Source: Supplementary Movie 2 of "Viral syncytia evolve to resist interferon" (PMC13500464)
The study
The authors use vesicular stomatitis virus carrying the SARS-CoV-2 Spike in place of its own surface glycoprotein (rVSV-S), and recombinant SARS-CoV-2, to ask how Spike, its furin cleavage site and its ability to fuse cells bear on infection under interferon.

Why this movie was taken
It is one of four live recordings comparing wild-type Spike with a cleavage-site mutant (R685S), each with and without interferon. Here Vero cells (African green monkey kidney) were given IFN-β at 0.05 ng/ml for 20 h, then infected with wild-type rVSV-S at a low dose (MOI 0.01) and kept in the same IFN-β. Green is eGFP made from the viral genome, so it marks infected cells; uninfected cells are not visible. Single widefield panel, 10× objective, one frame every 30 min. The printed clock runs from 0:29:59 to 23:59:59 (h:min:s), apparently counted from the start of recording, which was 16 h (supplement) or 18 h (methods) after infection; the supplement gives the length as 20 h. Scale bar 300 µm.

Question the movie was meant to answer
In interferon-treated cells, how do the number, size, shape and brightness of the green infected areas change over time, if at all?

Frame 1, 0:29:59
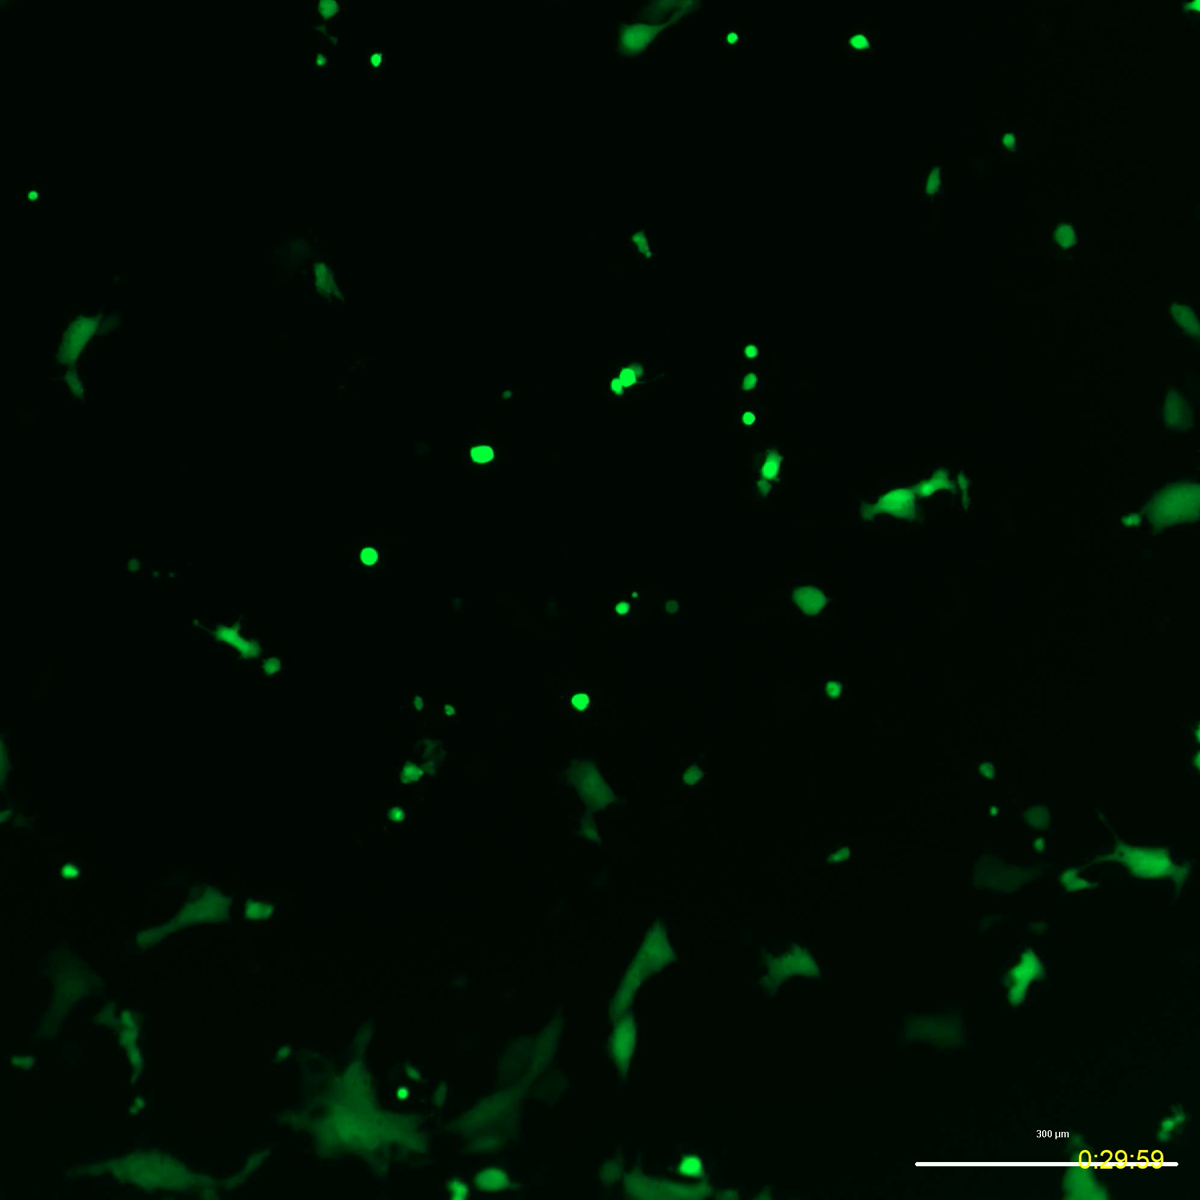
Vero cells cannot make their own type I interferon but respond to it: added IFN-β acts through IFNAR and JAK-STAT to induce antiviral genes that can restrain viral entry, RNA synthesis or release. rVSV-S enters through ACE2 using Spike, replicates in the cytoplasm, and makes eGFP with its other genes, so eGFP reports viral gene expression. The virus can then spread as new particles or, because Spike also reaches the cell surface, by fusing an infected cell with ACE2-bearing neighbours into a syncytium. Furin cleavage primes Spike for that fusion, and the experiment asks whether this route still works when interferon has prepared the uninfected, invisible neighbours.

About 16–18 h into infection, interferon has not prevented viral gene expression: dozens of separate cells or small clusters express eGFP, with wide dark stretches between them. Many are compact, bright and rounded, about 15–25 µm across, probably cells rounding up under viral damage. Others are spread or spindle-shaped. A few are much larger, notably a dimmer, many-armed body roughly 150 µm across near the lower edge, too big for a typical single Vero cell. It is probably an early syncytium, though tightly packed infected neighbours could look similar without a nuclear or membrane marker.

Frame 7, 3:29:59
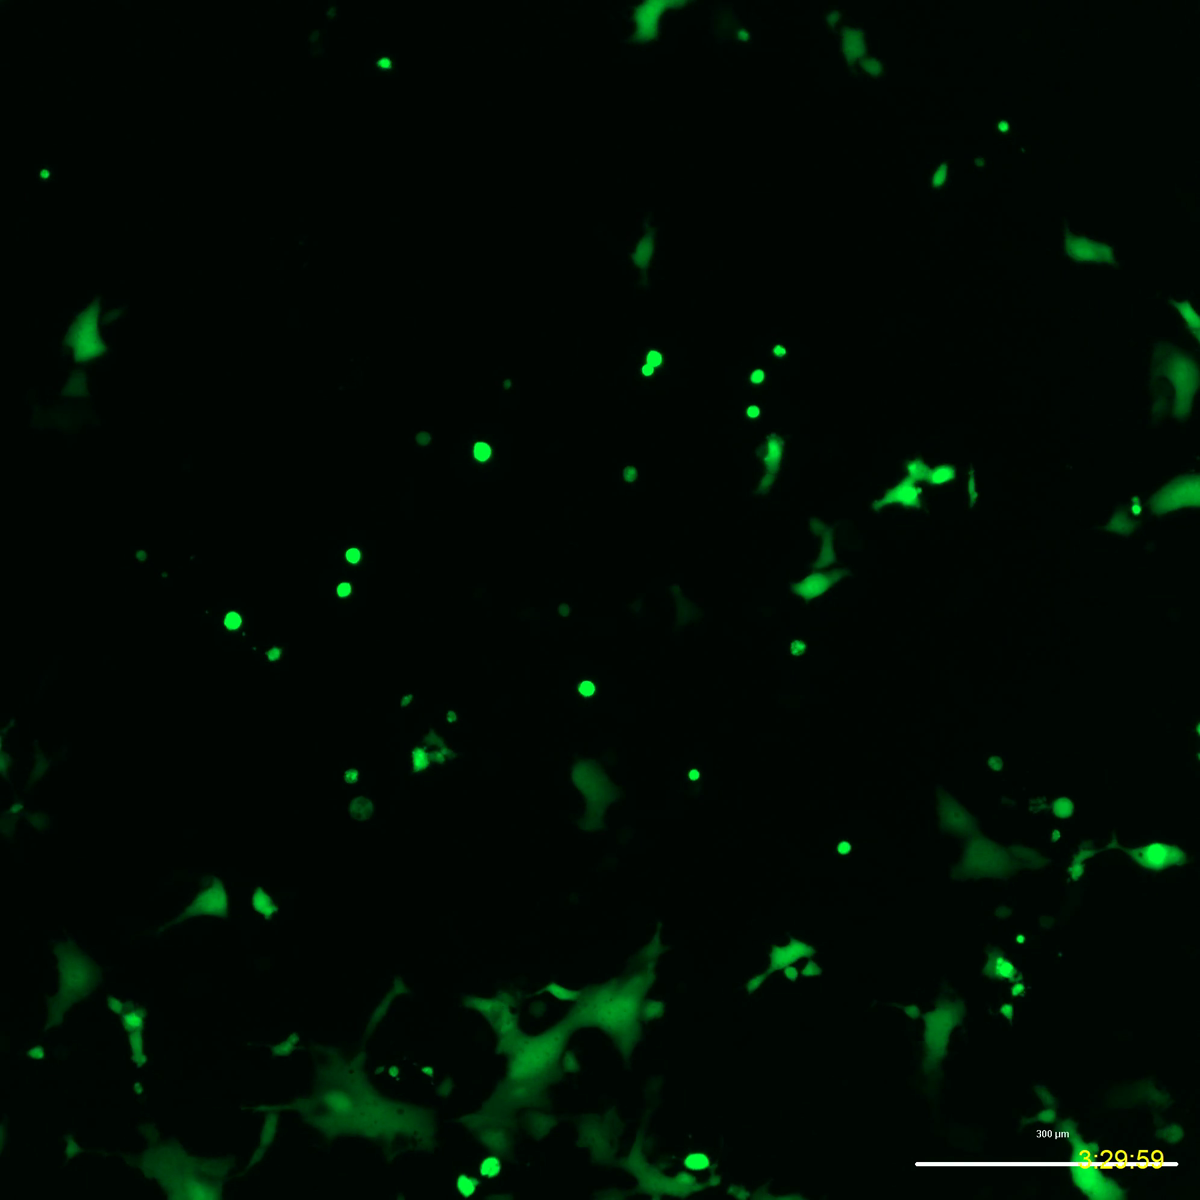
Infection is now spreading mainly by growth of a few existing foci, and the clearest case looks like cell–cell fusion. Near the lower edge, an elongated infected pair and a dimmer neighbouring body come into contact between about 1:30 and 2:00, and by 2:30 form one continuous, branched mass roughly 300 µm long with fairly even eGFP. Merging within about an hour suggests that the cytoplasms joined and soluble eGFP mixed, probably through surface Spike engaging ACE2 on adjacent cells. Overlap of separate cells remains possible without a membrane marker.

Elsewhere, dim cells brighten and a few new eGFP-positive cells appear beside older ones, as viral gene expression rises. These could be newly infected by particles or by fusion, or infected earlier and only now detectable. Meanwhile several spread cells contract into small bright spheres, and one bright cluster at the lower right breaks into fragments, consistent with cell death. Much of the upper field still holds isolated infected cells, so spread is patchy, as interferon restraint would predict, though this movie lacks the untreated comparison.

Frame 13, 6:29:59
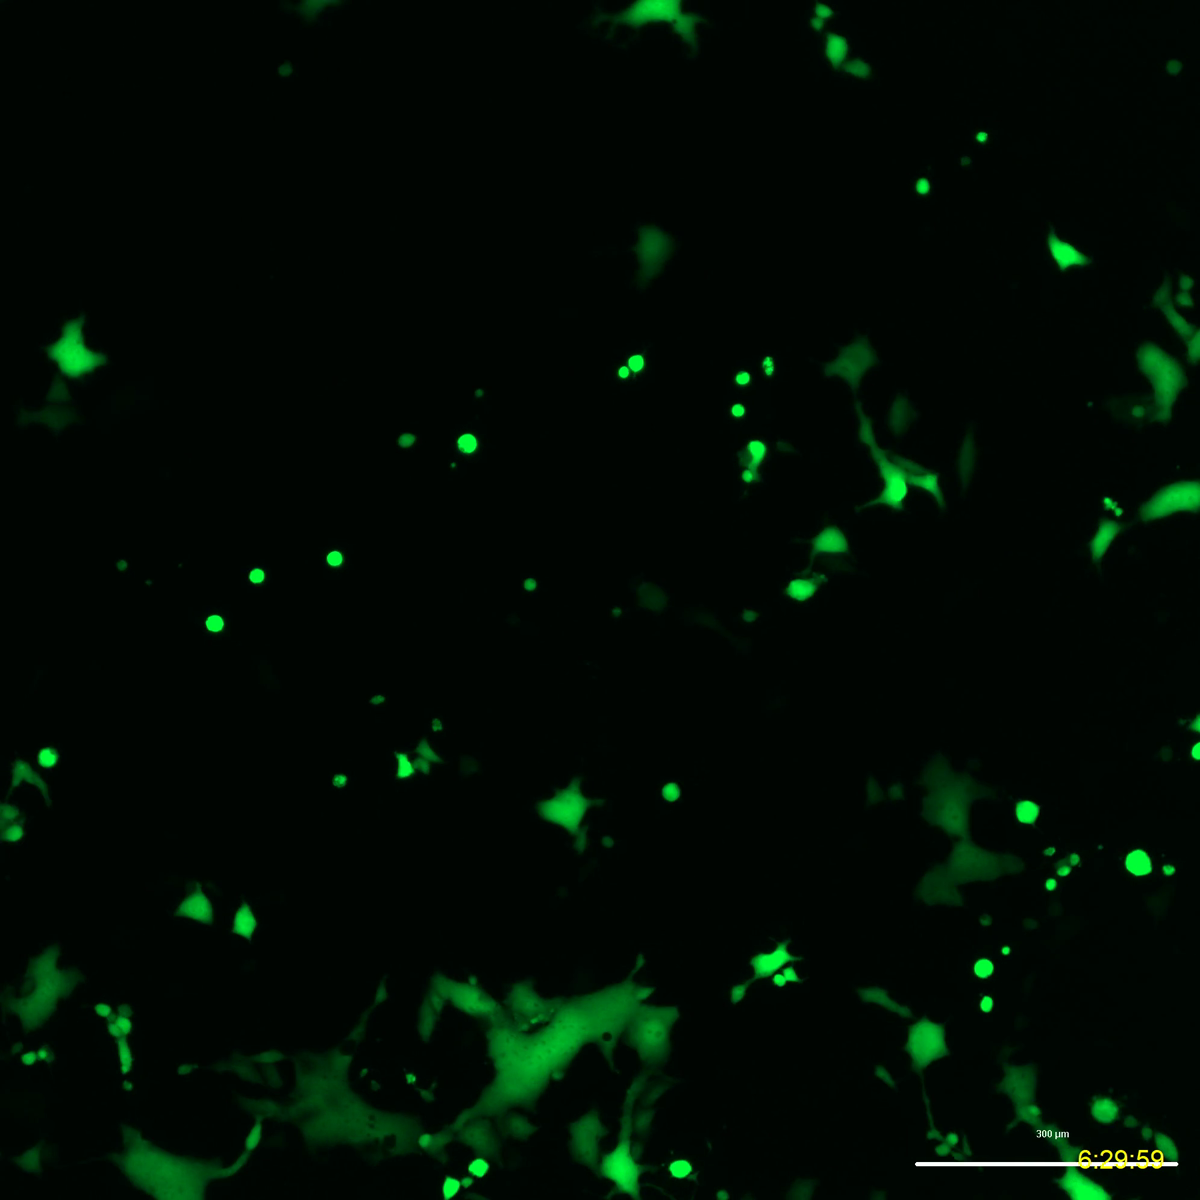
Infection keeps spreading outward from established foci, while most isolated infected cells start no new focus around them. On the right, the paired dim mass enlarges in steps: its upper lobe broadens by 5:00 and a new lower lobe appears by 6:30, taking it from about 4,700 to 8,400 µm². Its eGFP dims by roughly a fifth as the upper lobe appears and ends about as bright as at 3:30. A drop with each gain in area is what fusion with uninfected neighbours should give, as the same soluble eGFP fills more cytoplasm while viral expression tops it up; simple flattening or newly infected neighbours could contribute. The large lower mass gains a dim body at its edge around 5:30, which then brightens. In the upper right, a small bright cluster extends an arm from about 4:30, later reaching a dim cell first visible at 6:00, so contact-linked spread is not confined to the largest foci. By contrast, the many-armed body present since the start stays near 13,000 µm², so a large focus need not keep growing.

Cell damage proceeds in parallel. Some spread cells contract into compact, brighter forms, one long tethered cell at the right snaps its processes and rounds into a sphere, and an older sphere disappears, probably by detaching. Contraction can concentrate eGFP, so brightness alone does not mean more viral expression.

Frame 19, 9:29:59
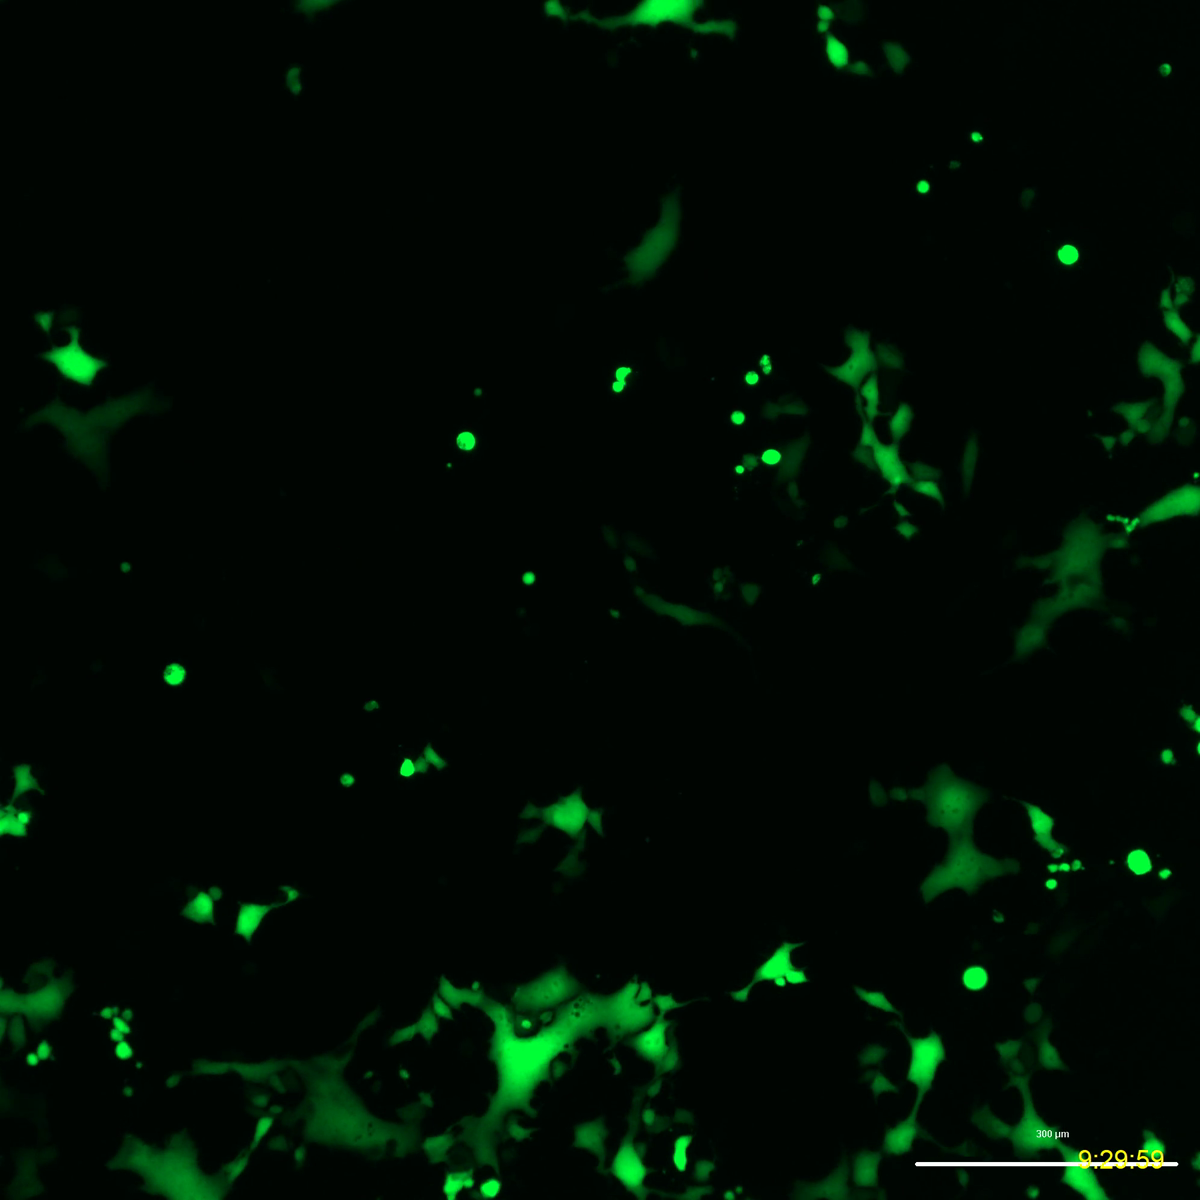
Fusion still looks like the main way foci expand despite IFN-β. At the right, a bright cell beside small debris stretches until 8:30, then by 9:00 becomes a lobed mass nearly 200 µm long and clearly dimmer. Such a rapid drop favours eGFP diluting into uninfected neighbours over new viral expression. Two dim central bodies also join into one strand, and near the left edge dim lobes below a bright cell join into a three-cornered body by 9:30. Two bright spheres at the lower right meet at 8:30, form an ellipse at 9:00 and are one larger sphere by 9:30, so rounded cells may still fuse. Another compact rounded cell, beside the paired dim mass, re-extends by 8:30; rounding is therefore not always terminal.

The older foci are now reorganising. The paired mass stays near 8,000–8,600 µm² while its eGFP brightens by about half, consistent with continuing viral expression without new neighbours. The large lower mass brightens in its trunk and its right edge becomes ragged and broken, probably contraction and early breakdown. Nearby, a thin-rimmed body about 40 µm across is seen only from 8:00 to 9:00, shifting slightly before it is gone; it is probably a swollen dead or dying cell that floated in or detached, and whether it lysed cannot be seen. Much of the upper left stays dark.

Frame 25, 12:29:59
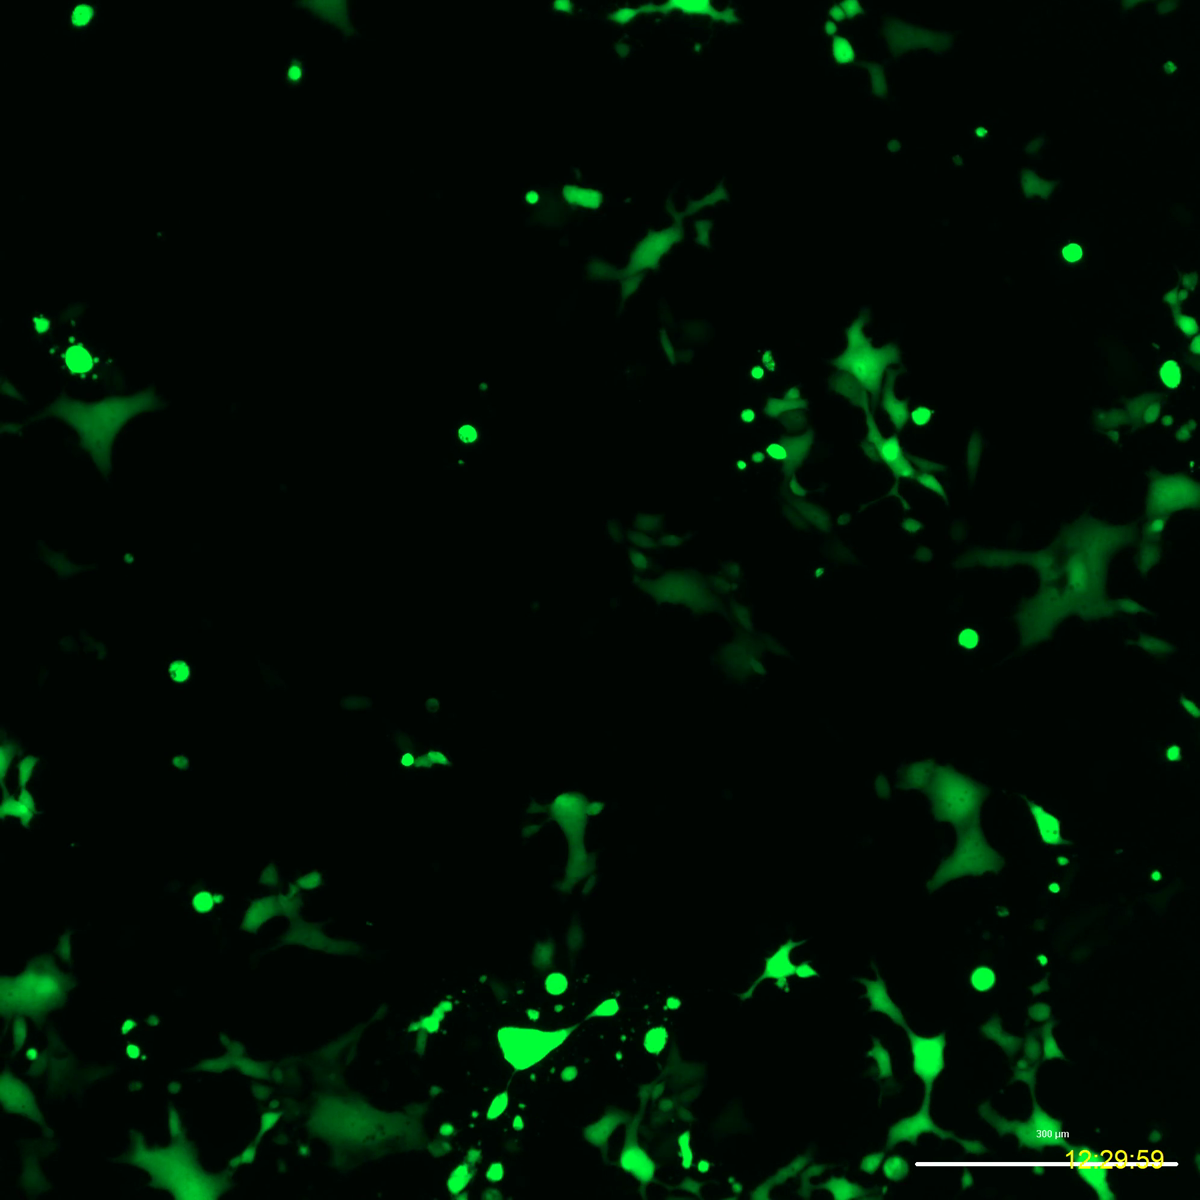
The largest lower focus now collapses, confirming the breakdown suspected earlier: its infected area shrinks because the probable syncytium dies, not because infection clears. Its arms thin and retract from about 10:00, its margins shatter into droplets by 11:00, and by 12:30 a dense core roughly 80 µm across remains among rounded fragments. Cytoskeletal contraction and detachment probably concentrate eGFP in the core, so its brightness is poor evidence of new viral expression. A bright cell at the left also contracts and blebs around 12:30. The older many-armed body next to the collapse stays intact, so death is not spreading at once to every neighbour.

Other foci meanwhile keep expanding despite IFN-β. A star-shaped infected body above the collapse lengthens downward, and dim cells appear between the two from 11:30. The right-hand lobed mass gains a long arm, the central strand widens into dim lobes, and a lower-left cell spreads and dims within the last half hour, as expected from fusion with uninfected neighbours. A clump of bright spheres appears abruptly at 11:00, lies about 85 µm away at 11:30 and is absent at 12:00, when a single sphere lies about 100 µm from it; these are probably loose, drifting cells, so a merger cannot be inferred. Growth and death are running in parallel, with wide areas still eGFP-negative.

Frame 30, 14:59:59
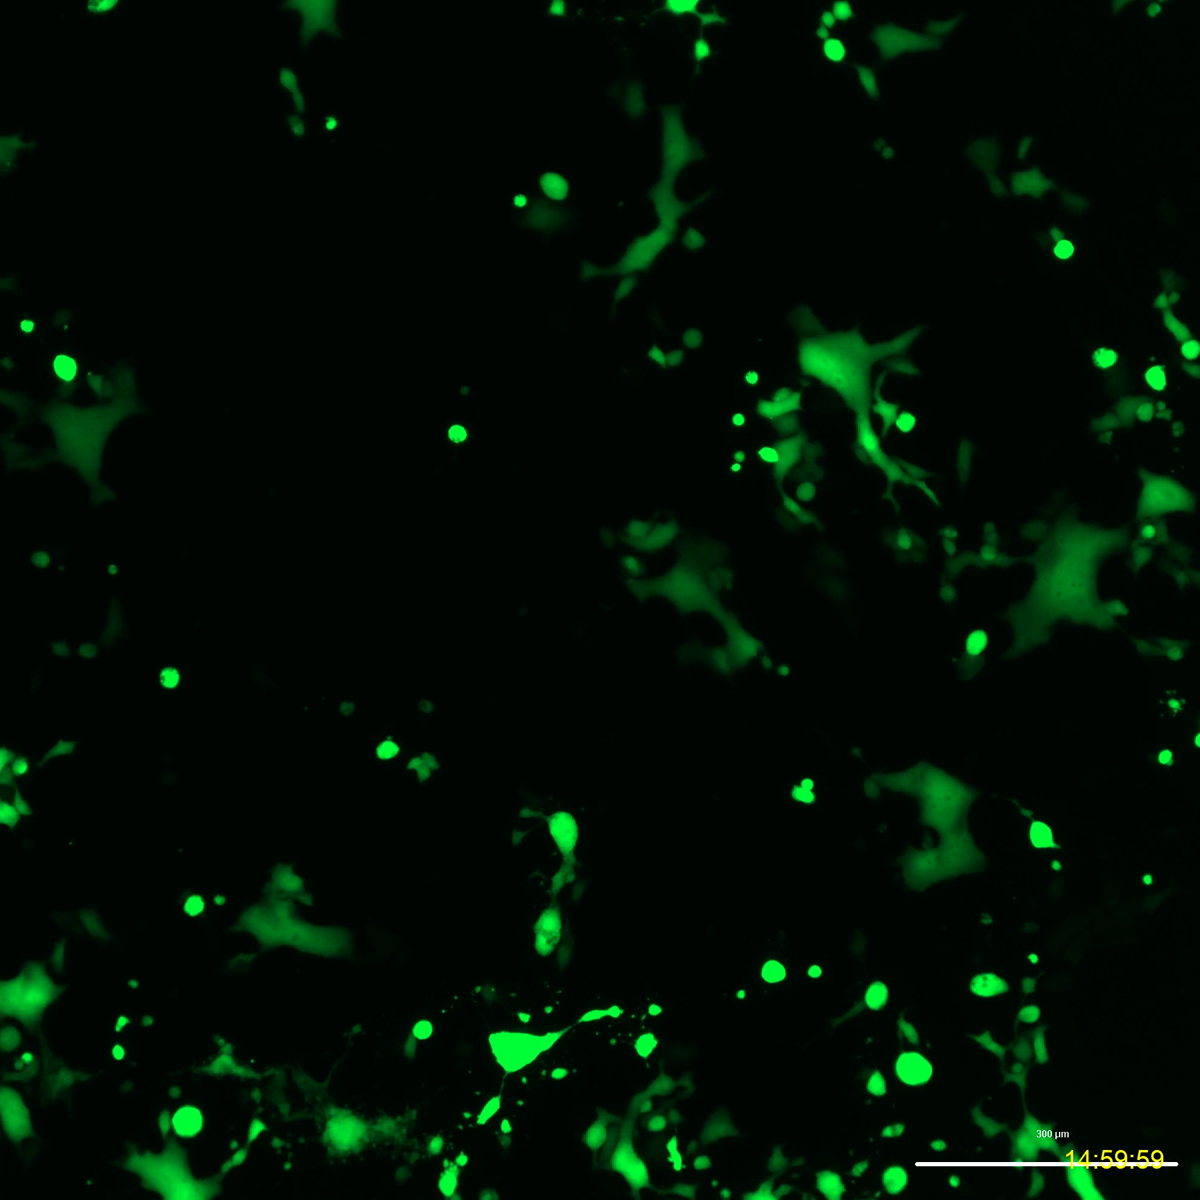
Collapse now reaches further foci while others still grow, so under IFN-β each focus follows its own course of fusion, growth and death. The many-armed body near the lower edge, a probable syncytium already present in the first frame, kept an area near 13,000 µm² until 14:00; it shrinks by 14:30 and its margins shatter around a ragged core by 15:00. Such a large infected body can therefore survive at least 13 h of recording before it fails abruptly. Just above the dead core, a bright sphere gives way by 13:30 to a dim, grainy body continuous with the lengthened star-shaped focus, as expected if it fused and shared its eGFP; by 15:00 that strand has contracted into two bright ends on a beaded thread. A branched infected group at the lower right breaks its tethers by 13:30 and rounds up by 14:00, probably through cytoskeletal failure.

Growth continues elsewhere. The upper-right cluster that earlier sent out a bright arm broadens at its upper end into a wide body with new arms, becoming one of the largest foci. The paired mass gains a dim lobe at 13:00, and an upper focus acquires a faint extension at 13:30 that brightens into a strand about 200 µm long.

A trio of bright spheres and another large one appear abruptly by 14:30 without a dim phase, probably detached cells settling rather than new infections. The blebbing cell at the left becomes smooth again, so its blebbing was not immediate death.

